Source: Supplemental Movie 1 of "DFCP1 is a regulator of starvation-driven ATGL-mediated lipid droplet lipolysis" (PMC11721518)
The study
The authors ask what DFCP1, a protein found on lipid droplets (LDs), does in LD metabolism in cultured human cells, and how it relates to ATGL, the rate-limiting enzyme of LD lipolysis.

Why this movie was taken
It is a fluorescence recovery after photobleaching (FRAP) experiment under fed conditions. U2OS cells express GFP-ATGL (shown in yellow; brightness reports where ATGL is). Left panel, "CTRL 4hF": control cells. Right panel, "DFCP1-KO 4hF": DFCP1 CRISPR knockout cells. "4hF" most likely means 4 h in fed (basal growth) medium. Cells were given 200 µM oleic acid for 20 h to form LDs, and LipidTOX Deep Red for 30 min; only the yellow channel appears to be shown. White boxes mark the photobleached regions, chosen on individual LDs; per the methods, bleaching was done about 1 min into imaging. Spinning disk confocal, one image every 5 s, 37°C; printed clock runs 0 to 900 s. Scale bar 10 µm.

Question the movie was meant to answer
After bleaching, does GFP-ATGL signal return to individual LDs, how fast and how far, and does this differ between control and DFCP1 knockout cells?

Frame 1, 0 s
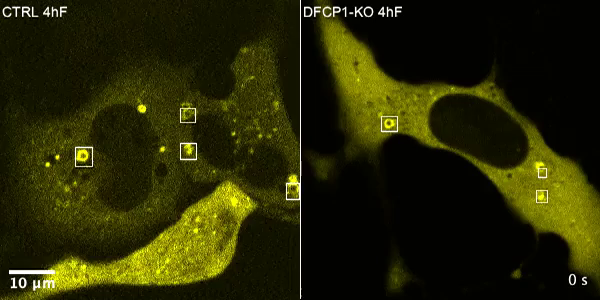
ATGL, the lipase that takes the first fatty acid off stored triacylglycerol, has to sit on the phospholipid monolayer of a lipid droplet to work. In other studies it binds there through a hydrophobic C-terminal region, needs the co-activator CGI-58 for full activity, and is restrained in fed cells by perilipins. These U2OS cells, loaded with oleic acid, hold GFP-ATGL in two visible pools. One is spread through the cytoplasm and largely excluded from the nuclei; the other coats droplets, and the larger boxed droplets in both panels show it as a bright ring around a dark, lipid-filled core. Some dark round spots in the cytoplasm lack a rim and may be droplets carrying little ATGL, or other vesicles.

No bleaching has happened yet, so the boxed droplets still carry their lipase. Bleaching will ask whether bound ATGL is exchanged for unbleached molecules from outside the droplet, and whether DFCP1 alters that exchange. The knockout cell has a strong diffuse pool and few bright droplets, but expression varies widely even among the control cells, one of which is much brighter than its neighbours, so this difference cannot yet be credited to DFCP1 loss. One small knockout box lies beside a bright droplet rather than squarely on it.

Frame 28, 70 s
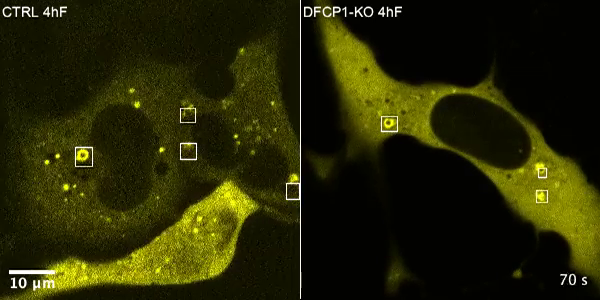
Three of the four boxed control droplets lose their fluorescent ATGL within one 5 s interval, between 65 and 70 s, after a minute in which their signal held roughly steady. The abruptness and the confinement to the boxes fit the bleach pulse: the lipase is probably still bound but dark, and lipolysis has not stripped it off. The droplet signal just outside the box at the cell edge stays bright, so neighbouring droplets have not visibly resupplied it. Any return must come from unbleached ATGL, most likely from the cytoplasmic pool.

Soluble lipase is hit as well. The near end of the very bright control cell loses about a quarter of its signal in the same interval, while its far tail does not, so a mobile pool near the pulse has been darkened and some of the supply for recovery is now dark.

The ringed control droplet beside the large nucleus keeps a bright coat, and the boxed knockout droplets show no dip in any image, so they have not been bleached yet.

Smaller ATGL-coated droplets around the control nuclei shift and come in and out of view, probably through transport or focal drift, while the large ringed ones stay nearly fixed.

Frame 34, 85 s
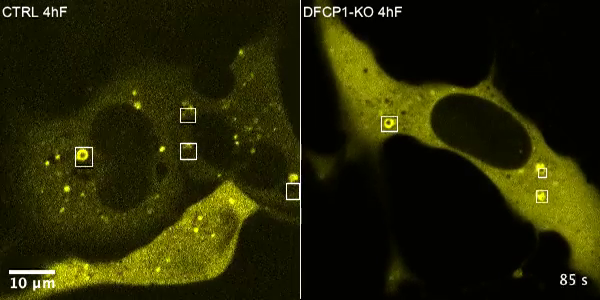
ATGL is not visibly rebuilding a coat on the three bleached control droplets. Their signal steps down again by 75 s, as does the soluble lipase of the very bright cell beside them, so a second pulse probably followed 5 s after the first. Ten seconds later the boxes are still dark, apart from signal along the upper edges of two that was already there at 70 s. A soluble protein of this size should cross a box this small within seconds, so delivery through the cytoplasm is probably not what limits recovery. More likely, bleached lipase still occupies the monolayer and leaves slowly, keeping binding sites filled. A droplet that drifted out of focus would also look dark, and this channel does not show the lipid to rule that out.

The ringed control droplet keeps a bright coat but loses a little signal, and the soluble pool in its cell also slips slightly. The boxed knockout droplets are unchanged, with no dip and regrowth. They show a stable coat but not its turnover, so the genotypes cannot yet be compared. Small droplets in the control cells keep shifting and flickering, without a clear trend.

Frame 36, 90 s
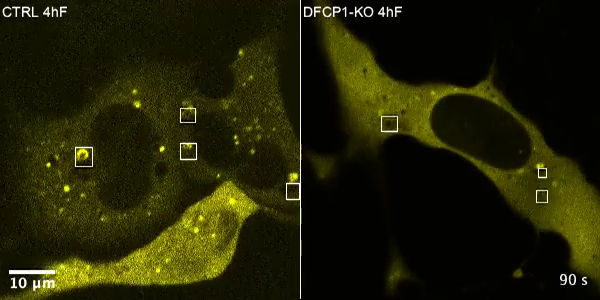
The bleach pulse has now reached the knockout cell. Between 85 and 90 s its boxed droplets lose their fluorescent ATGL, while part of the droplet just outside the small box stays bright. Knockout recovery should therefore be timed from here, about 20 s after the first control pulse.

The cytoplasmic ATGL dims too, most strongly near the two lower boxes, where it falls by about half, and by about a fifth in the broad arm across the nucleus. Bleached soluble lipase has probably diffused out and mixed with unbleached molecules within seconds, although stray bleaching light could contribute. This supports a mobile cytoplasmic supply, but that supply is now partly dark, which will lower the apparent recovery.

The three bleached control droplets show no clear refilling. The ringed one loses roughly a sixth of its boxed signal in the same 5 s while its brightest part persists, so a partial bleach has probably begun there.

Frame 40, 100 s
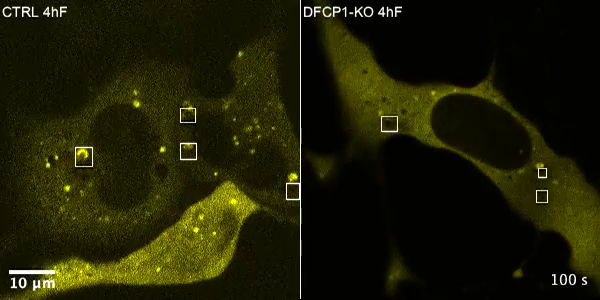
The soluble ATGL pool in the knockout cell takes a second loss. Cytoplasmic signal around the two lower boxes evens out slightly by 95 s, then by 100 s it drops again, deepest near those boxes and reaching the far ends of the cell. Simple mixing should fade the dark zone, not deepen it, so another bleach pulse is likely, with mobile bleached lipase then spreading. If so, knockout recovery should be timed from about 100 s rather than 90 s. Its boxed droplets remain dark, while part of the bright droplet beside the small box keeps its ATGL.

In the control, the ringed droplet has lost about a quarter of its boxed signal since 85 s and its coat is reduced to a bright upper arc. The very bright cell's soluble pool and the boxed droplet nearest it dip again by 95 s, so more bleaching light reached the control cells and partial bleaching is the likeliest cause of the arc. If so, the surviving arc would suggest that ATGL does not quickly even out around the monolayer. The other three control droplets show no clear refilling, only the residual upper-edge signal on two of them, consistent with slow exchange so far.

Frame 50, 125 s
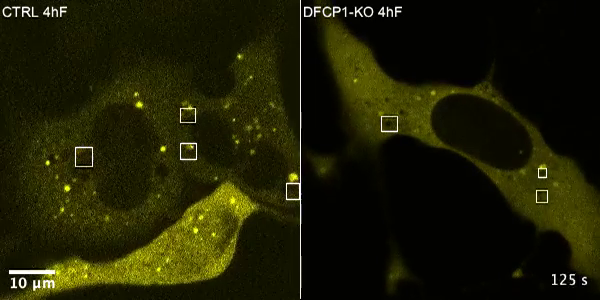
The last boxed control droplet now loses its ATGL signal. Its bright arc holds from 100 to 115 s, halves by 120 s and dims again by 125 s, an abrupt, box-confined loss that fits one or two bleach pulses, so this droplet's recovery should be timed from about 125 s. Before that, the gap in the coat did not fill for 15 s, so lipase either spreads slowly over the monolayer or is held in an uneven patch.

In the knockout cell, soluble ATGL evens out: the dark zone around the two lower boxes fades as unbleached molecules mix in. The boxed droplets still lack a bright rim, and a dark round core, probably the droplet itself, shows in the box on the far side of the nucleus. Cytoplasmic supply has thus returned faster than the coat, pointing to slow exchange at the surface.

A small spot sharpens just inside the upper edge of one control box, beside signal that was never fully bleached, so it is more likely a shifting unbleached droplet than recovery. The genotypes do not yet clearly differ.

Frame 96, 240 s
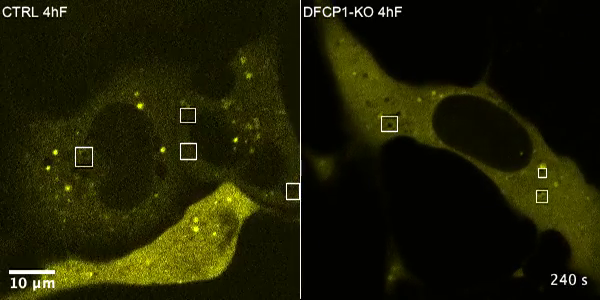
More bleach pulses strike the control cells before recovery can be judged. The box beside the very bright cell's tip goes dark at 135 s, the one above it at 140 s, and the cell-edge box together with the bright droplet cluster just outside it at 150 s, each within a single 5 s interval. Such steps fit bleaching far better than transport or lipase release, and they also erase the leftover edge signal in one box. Recovery on these three droplets therefore starts only 90 to 105 s ago, and on the ringed one about 2 min ago. Unboxed droplets beside the large nucleus remain bright, so general fading does not explain the loss.

The first fresh ATGL now appears on bleached droplets. The ringed control droplet, dark at 125 s, has a faint rim around a dark core, although its signal is still below a tenth of the original. In the knockout cell soluble ATGL is nearly even, and the droplet across the nucleus gains a thin rim slightly brighter than the cytoplasm, where before there was only a dark hole. The lowest box shows a faint patch from about 200 s. The other control boxes still match their surroundings. Bleached lipase probably still holds most binding sites, and exchange has begun slowly in both genotypes.

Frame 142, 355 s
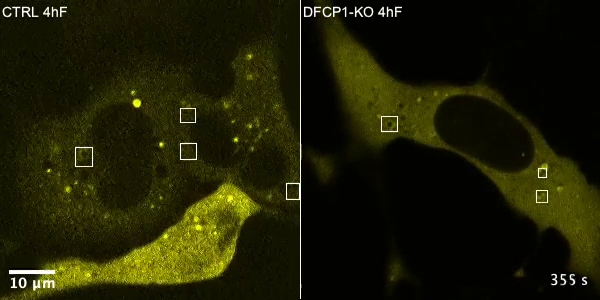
Fresh ATGL keeps joining the bleached surfaces, slowly, about 3.5 to 4 min after the last control pulses and 4 min after the second knockout pulse. In the control, the droplet beside the large nucleus now carries a faint but continuous ring around its dark core, at about a tenth of its original excess over the cytoplasm; the other three boxes have risen by a tenth or less. A ring that thickens in place around the same core is what rebinding predicts, and a passing droplet would not produce it.

In the knockout, the rim around the dark core across the nucleus has risen clearly above the surrounding soluble ATGL, to roughly a fifth of its original excess. The patch in the lowest box grows too. Soluble lipase evened out minutes ago, so the slow step is probably release of bleached lipase from the monolayer or rebinding to it, not delivery.

The unboxed ATGL-coated body above the large control nucleus becomes larger, rounder and brighter between 300 and 315 s. It had been this large until 55 s and halved within one image, so refocusing or regrouping of droplets is likelier than rapid recruitment of lipase.

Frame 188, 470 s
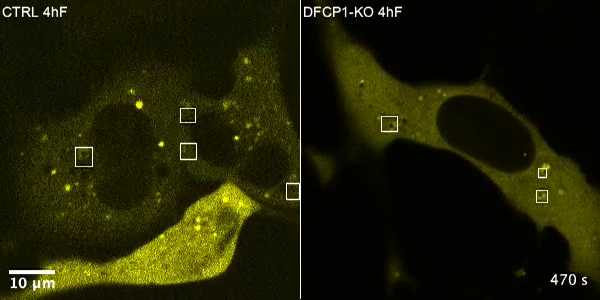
The knockout droplets now regain ATGL visibly, about 6 min after their second pulse. Across the nucleus, the dark core is enclosed by a pale rim that has brightened steadily since 240 s, while the cytoplasm around it has hardly changed. In the lowest box the patch has become a small ring-like arc with about a third of its original excess. Because the cores stay in place and the rims grow gradually, rebinding explains this better than passing droplets.

Control recovery is weaker, a little over 5 min after the last pulses. The droplet beside the large nucleus keeps a faint ring at about a tenth of its starting excess, and the other boxes have regained between a tenth and a fifth. That droplet began much brighter and its cell has a dimmer soluble pool, so the difference cannot be pinned on DFCP1 loss. Unboxed control droplets keep bright ATGL.

An ATGL-bright spot appears in the knockout cell's broad arm at 425 s, moves nearly 3 µm away from the nucleus by 460 s, fades for an image and is partly back by 470 s. It is probably a small droplet carrying its lipase along, perhaps on microtubules, a reminder that transport can mimic recovery in a fixed box.

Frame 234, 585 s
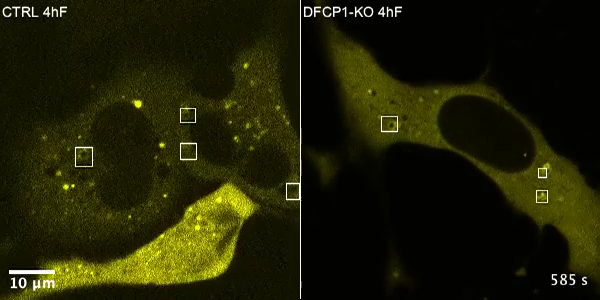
ATGL exchange on the droplet surface continues, slow and still incomplete about 7.5 min after the last control pulses and 8 min after the second knockout pulse. In the control, the ring beside the large nucleus is now plain around its dark core but holds only about 15% of its original excess; the other three boxes have regained roughly 15 to 20%. One of these brightens mainly along the edge nearest unbleached droplets, so movement may contribute there.

In the knockout, the droplet across the nucleus carries a complete pale rim at about two fifths of its original excess, and the lowest box holds a distinct arc at nearly half. Both are higher than any control, but this is one cell with more soluble lipase, so the lead is only suggestive.

Soluble ATGL in the very bright control cell and in the cell next to it has started to climb back, whereas it stays flat in the large-nucleus cell and in the knockout. Unbleached lipase from parts of those cells outside the field or focal plane could supply it.

Unboxed droplets move while keeping their lipase. The spot in the knockout's broad arm jumps back about 2 µm toward the nucleus by 485 s and then shuttles over 1 to 2 µm, so its earlier outward run was not sustained.

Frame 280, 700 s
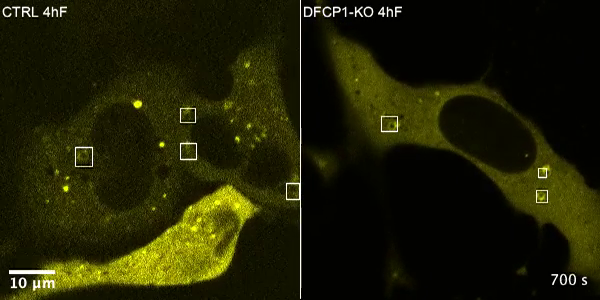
Fresh ATGL is clearly rejoining bleached droplets, about 9 to 10 min after the pulses. In the knockout, the lowest box holds a bright arc around a dark core with a little over half of its original excess, and the dark core across the nucleus has a complete rim at about half. A brighter spot on that rim's nucleus-facing side is probably a small coated droplet docked alongside, but the opposite side of the ring has brightened too, so docking alone does not explain it. The third knockout box is different: the unbleached part of its neighbouring droplet moves into it, so its rise reports movement and cannot measure exchange.

The control ring beside the large nucleus has also grown steadily, to nearly a fifth of its original excess. The other control boxes have regained about a fifth to a third. Slow replacement thus occurs with and without DFCP1. The control cells' dimmer soluble pool offers less fluorescent ATGL, and the original coats were too bright to read fully, so the larger knockout fractions cannot be assigned to DFCP1 loss by eye.

Unboxed control droplets retain their lipase. One small droplet shifts around a brighter neighbour at about 1.5 to 2.5 µm and remains separate, with no sign of fusion.

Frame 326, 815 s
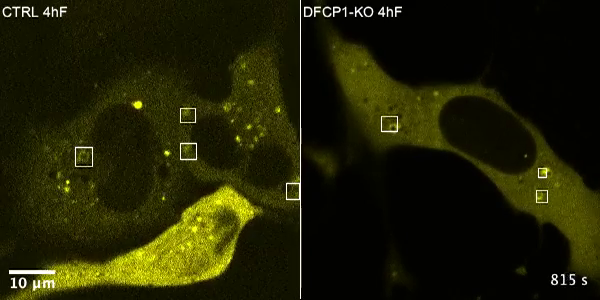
Recovery now differs from droplet to droplet, about 11 to 12 min after the last pulses. The knockout droplet across the nucleus keeps gaining ATGL: its rim is continuous and bright around the dark core, at roughly 60% of its original excess, even as the droplet drifts about 1 µm to the corner of its box. The lowest knockout droplet has stopped rising; its arc changes shape and sits toward the box edge, but the total in the box stays within about a tenth of its value at 700 s, so most of the rebound lipase is still there. The bright droplet beside the small box now overlaps it, and a dark-cored droplet with a rim lies next to it, so that box reports movement.

The control ring beside the large nucleus is an obvious, slightly uneven circle at about a fifth of its starting excess and still climbing. Two other control boxes brighten as compact patches, one continuous with droplets at its upper edge, so rebinding and movement are harder to separate there.

Unboxed control droplets carry their ATGL as they move. One beside the large nucleus jumps about 2 µm between 805 and 815 s after staying still for at least 100 s, perhaps a brief motor-driven run, and keeps its brightness. A bright spot near the neighbouring cell's edge appears by 745 s, more likely arrival or refocusing than new binding.

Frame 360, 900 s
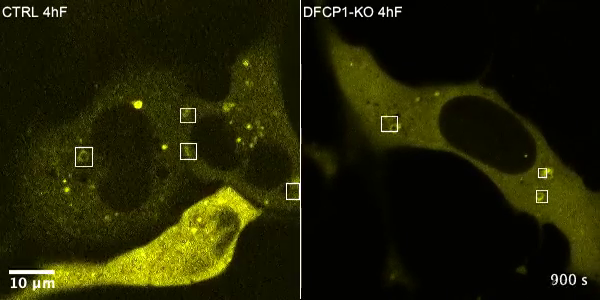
By the end of the recording, about 13 min after bleaching, ATGL has partly rebuilt its coat on bleached droplets in both genotypes. The control droplet beside the large nucleus shows a clear, closed ring around its dark core. It has grown steadily for more than ten minutes but reaches only about a quarter of its original excess over the cytoplasm. The cell-edge box regains about a fifth, and the other two control boxes about 40 to 60%, though compact, shifting patches there may include moving droplets.

In the knockout, the droplet across the nucleus has a continuous rim and the lowest one a bright arc around a dark core, each with roughly half of the original excess. The small box cannot be used, because a partly unbleached droplet moved into it. These fractions are upper estimates, since the brightest coats were clipped on the display before bleaching.

Some bound ATGL therefore exchanges over minutes, while much of the bleached lipase probably remains on the monolayer. The two usable knockout droplets recover more than the best-resolved control ring, which hints at looser binding without DFCP1. But droplet size, starting brightness, number of pulses and soluble supply all differ, so many cells and corrected intensities are needed.

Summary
ATGL starts lipolysis from the droplet's surface monolayer, so its action depends on how it moves between cytoplasm and droplet. At 0 s, GFP-ATGL coated droplets and filled the cytoplasm, but was largely excluded from nuclei. Bleaching came in several pulses. Three control droplets went dark between 65 and 75 s and were hit again at 135 to 150 s; the ringed one was partly bleached around 90 s and finished by 125 s. The knockout droplets were bleached at 90 s and probably again at 100 s. Soluble ATGL dimmed too; in the knockout cell it largely evened out by 125 s, at a little over half its starting level. Coats returned far more slowly. Faint rims around dark cores appeared on the ringed control droplet and on the knockout droplet across the nucleus by about 240 s, then brightened over the following minutes. At 900 s the control ring was closed but held only about a quarter of its original excess over the cytoplasm, while two knockout droplets held roughly half. A slowly exchanging fraction thus coexists with lipase that probably stayed bound.

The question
Yes, GFP-ATGL returns to individual droplets, over minutes and incompletely, in both genotypes: compare 125, 240, 470, 700 and 900 s. The clearest cases are the control ring beside the large nucleus (about 9% at 355 s, 15% at 585 s, 23% at the end) and the knockout droplet across the nucleus (about a fifth, two fifths and just over half at similar times). The lowest knockout droplet reaches about half by 585 to 700 s and then levels off. Other control boxes end between 20 and 60%, the higher values in boxes with shifting patches. Recovery looks fuller in the knockout, but this cannot be credited to DFCP1 loss: there is one knockout cell with two usable droplets, the soluble pools and pulse histories differ, and brightest coats were clipped before bleaching, so fractions are upper estimates. Rates and plateaus need corrected intensities from many cells.

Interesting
1. Coat and cytoplasm exchange on different timescales. Knockout soluble ATGL evened out within tens of seconds, yet rims took many minutes to return, so surface release or rebinding probably limits turnover. Confidence is moderate to high, because rims grew in place around the same cores. Tracking bleached droplets in 3D with the LipidTOX channel, and comparing ATGL lacking its droplet-binding region, would test this.

2. ATGL may spread slowly around a droplet. The ringed control droplet, partly bleached around 90 s, held a partial arc from 100 to 115 s, suggesting restricted lateral movement or clustering, perhaps at contacts with other organelles. Confidence is low, since tilt or focus could make an arc. Bleaching half a ring on large droplets, with organelle markers, would test it.

3. An ATGL spot lies within the knockout nucleus's outline from 0 s to 900 s, stays near the same end as the nucleus shifts, and becomes about twice as distinct after 100 s. It could be a nuclear lipid droplet, which other work reports in oleate-treated U2OS cells (PMC7266991), or a cytoplasmic droplet above, below or in an infolding. Confidence is low. Z-stacks with lipid and lamin markers, counted in both genotypes, would decide.

